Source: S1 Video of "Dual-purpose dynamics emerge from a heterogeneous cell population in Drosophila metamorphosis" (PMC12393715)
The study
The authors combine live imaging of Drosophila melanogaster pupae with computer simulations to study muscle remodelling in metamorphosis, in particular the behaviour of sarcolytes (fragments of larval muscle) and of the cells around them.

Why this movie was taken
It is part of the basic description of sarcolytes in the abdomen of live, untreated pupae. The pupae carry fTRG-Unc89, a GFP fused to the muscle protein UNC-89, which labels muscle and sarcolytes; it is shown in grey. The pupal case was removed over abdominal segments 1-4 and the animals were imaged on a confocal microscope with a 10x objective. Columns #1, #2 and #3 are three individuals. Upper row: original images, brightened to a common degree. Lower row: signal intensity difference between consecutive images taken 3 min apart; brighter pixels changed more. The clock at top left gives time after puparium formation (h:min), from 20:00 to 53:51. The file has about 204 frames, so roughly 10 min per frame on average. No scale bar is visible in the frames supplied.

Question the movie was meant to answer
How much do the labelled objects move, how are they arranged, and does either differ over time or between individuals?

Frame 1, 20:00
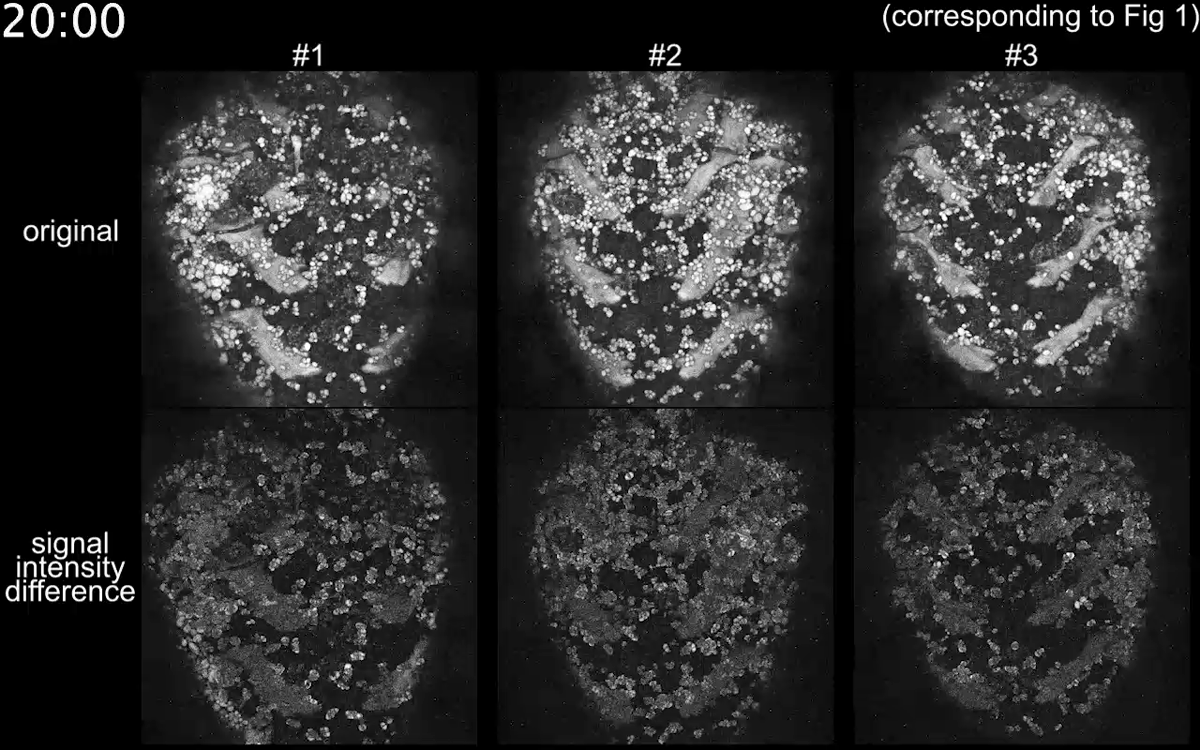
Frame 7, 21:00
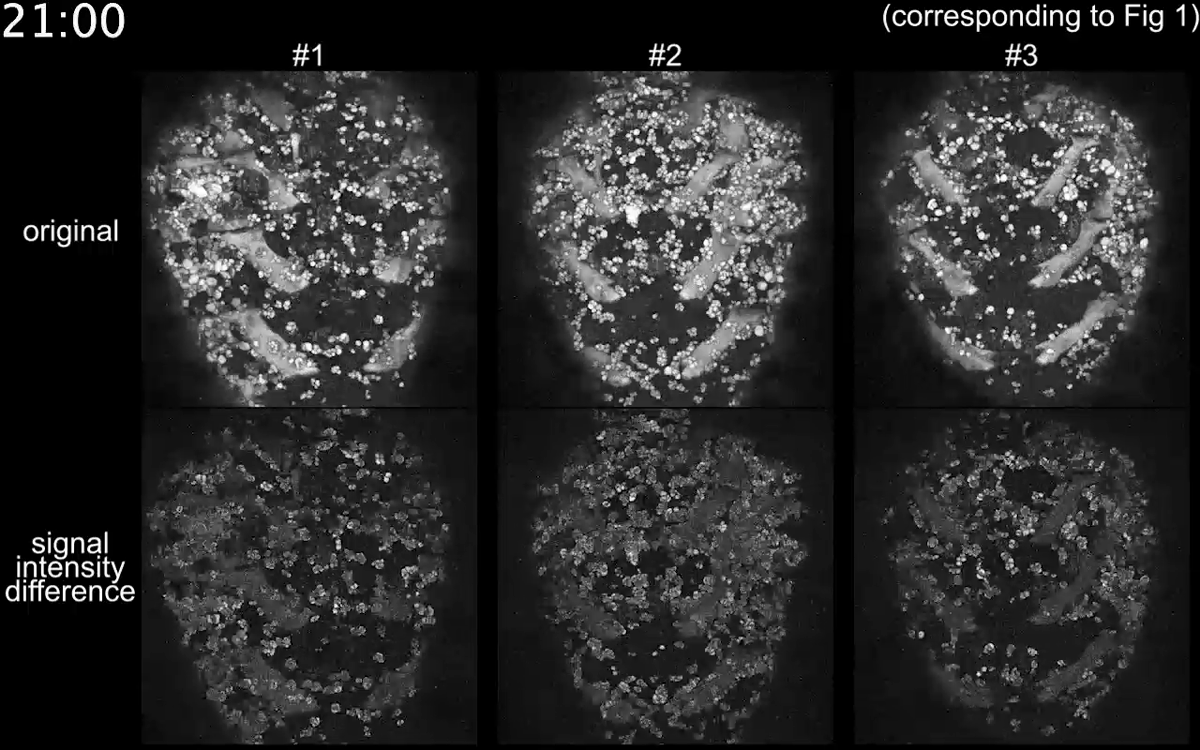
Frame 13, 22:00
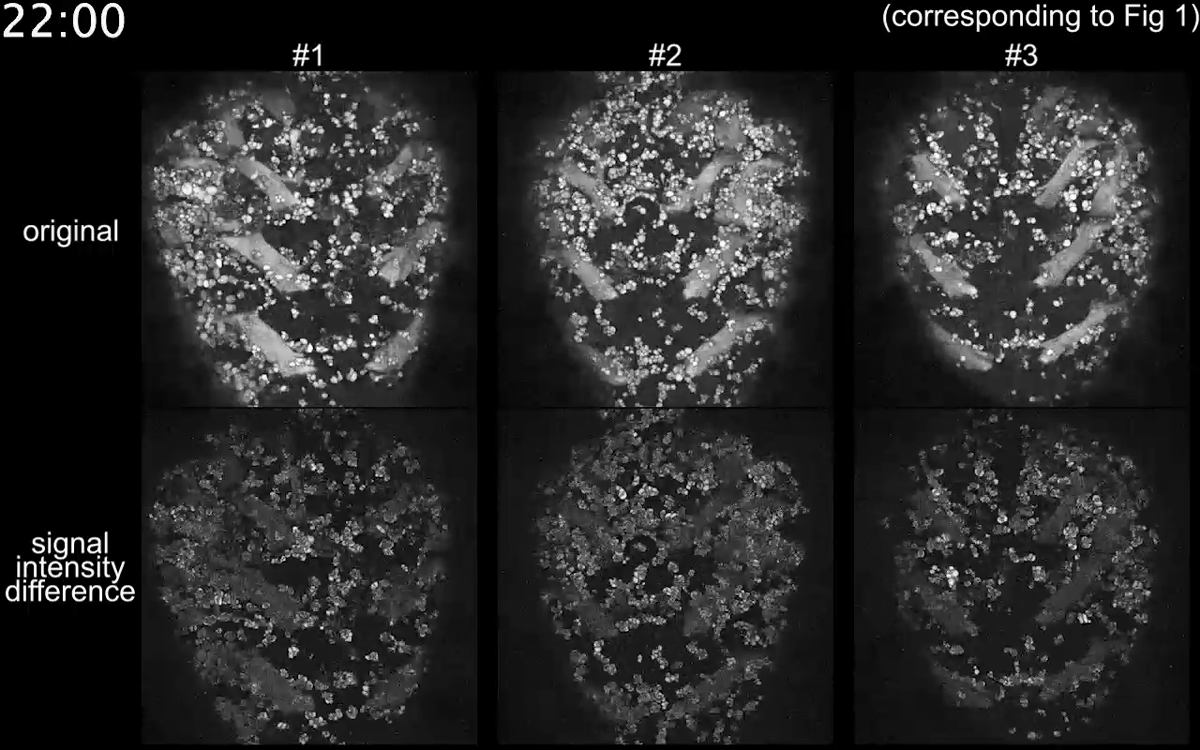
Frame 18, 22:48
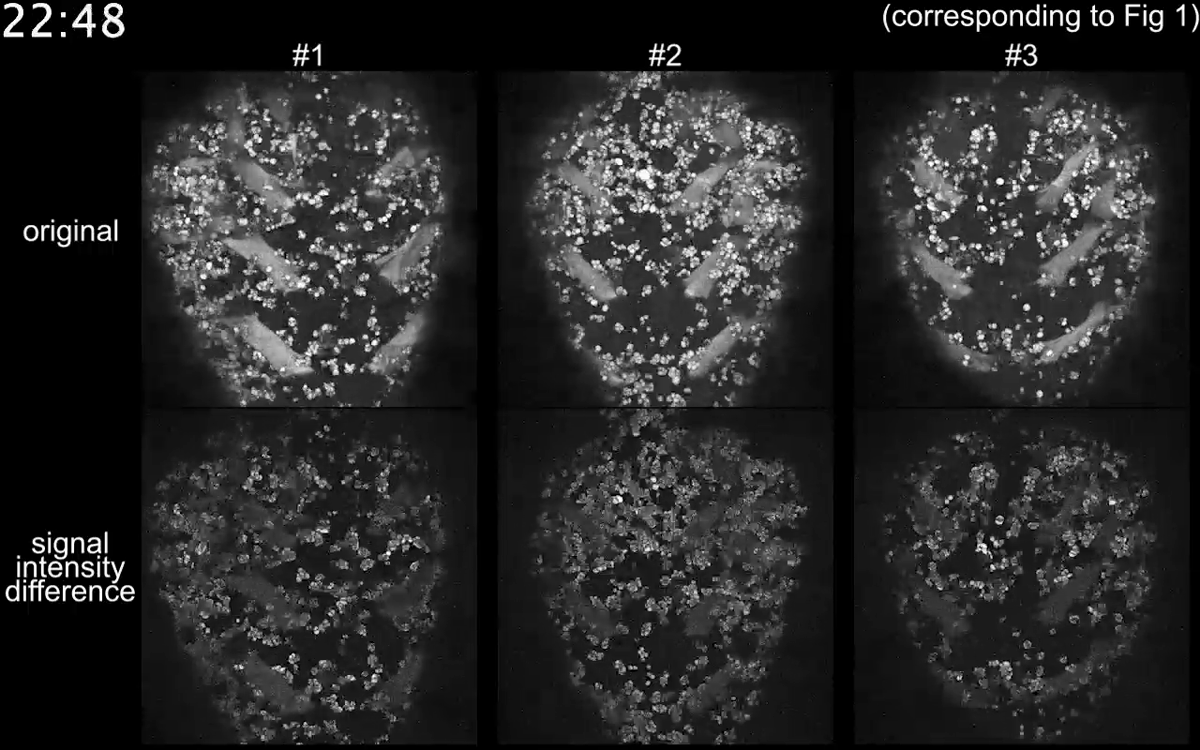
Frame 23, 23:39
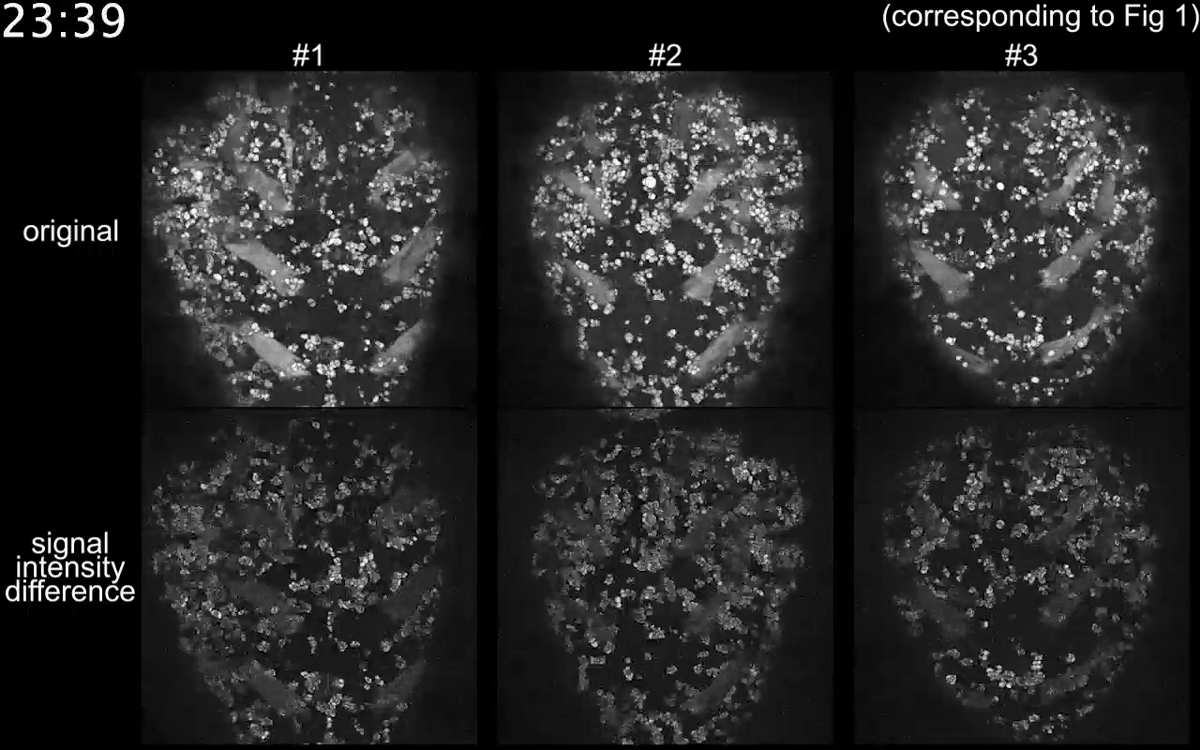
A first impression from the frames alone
Sarcolytes are most mobile while the heart should be paused, and slowest when it should be beating again. Seen: strong 3-min differences stay roughly level from 20 to 34 h, weaken from about 35 h in all three animals, and are lowest at 49-54 h, while the pieces remain bright and abundant. Known from other work cited in the notes: the heart pauses for most of the second day and resumes near 48 h. Inference: this order is the reverse of what pumped hemolymph would give, so the motion is probably driven by cells (swimming fat body, hemocytes) or body-wall movements. The slowing would then reflect crowding, adhesion or capture. The shared onset suggests a developmental switch or a jamming-like transition, not chance.

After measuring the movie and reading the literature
Muscle fragments in fly pupae slow down
In all three fly pupae filmed, fragments of dying larval muscle move most at about 28-34 h and then slow strongly until 50 h; the paper already reports this, and the idea that the heart is not the cause was not tested in these animals.

The tests that the heart argument needs, recording the heart and blocking hemocyte or fat body motility in these pupae, cannot be run on these files. The cause below is inference.

Larval muscles break into fragments that hemocytes carry through the pupal abdomen. The first reader saw them move strongly until about 34 h, then slow, and noted that this is the reverse of what a beating heart would produce.

The slowing is seen in 3 of 3 animals. Brightness-normalised 3-min differences peak at 28-33 h and fall to 54 h. Successive original frames correlate at about 0.3 at 30 h and 0.72-0.78 at 52 h, and the median block-matched step falls from about 4 to 1.0-1.4 pixels per 10 min. Two details were wrong: mobility first rises from 20 h to about 25-28 h, even off static muscle, and the decline starts near 32 h.

This is the source paper's Fig 1c. The paper gives minima at 88-93% of the peak and warns that this understates the slowing. Its ratio uses all pixels without a stated background correction. Calibrated on synthetic blobs, the change in correlation matches a fall of roughly 60% in step size, assuming independent random steps.

In other animals the heart is reported silent for most of the second day, restarting near 48 h but active only about 5% of the time. Motion is thus greatest during the reported pause, though so weak a restart is a poor test of pumping. One test was possible here: neighbouring fragments do not move together at any age. A control flow imposed in animal #2 was readily detected late but only weakly at peak motion, so bulk flow is excluded well late and poorly early. Active carriage by hemocytes among swimming fat body cells fits best. Packing, adhesion and loss of motility cannot be separated; the paper favours confinement, from simulation. A shared onset followed by an 18-hour decline is not evidence of jamming.

What I did not find in the paper is spatial order. In 3 of 3 animals the flanks settle before the midline at 36-48 h. The midline was not more mobile at the peak, and its posterior part had settled by 53 h in 2 of 3. By 10-min tracking the anterior half loosens after 51 h in 3 of 3, but the 3-min difference shows no rise, and brightness matching removes the anterior-midline change in animal #3. I do not attribute it to the heart.

Overall: an already published slowing, an untested comparison with the heart, and a tentative regional order. No other movie covers these ages.

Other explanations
Pumped hemolymph drives the population: about 8%. For: the midline settles later than the flanks at 36-48 h (3 of 3). Against: the reported order of heart activity, and no shared motion of neighbours; the control for that test is weak at 30-33 h.
Body-wall or muscle contractions: about 10%. For: contractions could fall between frames. Against: no smooth shared displacement, whole-frame shift <1 px; fat body movement elsewhere was shown not to be passive.
Brightness, focus or display artefact: about 3% for the main trend; about 40% for the late anterior loosening.
Jamming-like or sharp developmental switch: about 15%. For: shared onset at 31.5-32.5 h in 3 of 3. Against: decline is gradual over about 18 h. Density and free space were not measured.
Restarted heart causes the late anterior loosening: about 15%. For: timing, heart tube becoming visible. Against: it includes the anterior flanks, and fails two checks. Gut or body movements are equally untested.

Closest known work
Nearest: PMC12393715 (source, opened). Same slowing, same three animals, with a proposed cause. Left as new: only the comparison with heart timing, a calibrated size of about 60%, and the flank-before-midline order.
PMC4565115 (opened): heart pause through most of day 2, restart near 48 h; no sarcolytes.
PMC12148041 and PMC6113741 (opened): fat body cells actively swim at about 16-18 h, little evidence of hemolymph flow; the later slowing is not followed in the passages read.
PMC4855724 (opened): live imaging of sarcolytes persisting 3-4 days; no motion measurement in the passages read.
PMC3863427 (opened): ecdysone activates hemocyte motility at puparium formation; no later decline in the passages read.

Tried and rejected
Late anterior loosening, results against: the 3-min difference ratio in the anterior midline changes 0.462, 0.463, 0.465 (49.5-51 h) to 0.463, 0.463, 0.455 (52.5-53.8 h), so no rise in 3 of 3. With brightness matched, static correlation falls in #1 and #2 (0.55 to 0.43, 0.57 to 0.48) but not #3 (0.48 to 0.48).
Midline as especially mobile, results against: at 28-32 h the anterior midline was the less mobile region in 3 of 3 (fraction <=2 px 0.27-0.30 against 0.16-0.18 in anterior flanks; 3-min ratio 0.50-0.52 against 0.54-0.57 in posterior flanks). It therefore changes less and later, rather than always moving more. By 3-min ratio at the end it exceeds the posterior flank in 2 of 3.
Nearest-neighbour blob assignment gave the same trend but saturates near 4 px, so it was not used for size. Block-matched steps are also capped, so peak steps are lower bounds. A midline kymograph for heartbeat was uninformative. The first block-matching script returned nothing and was rewritten.

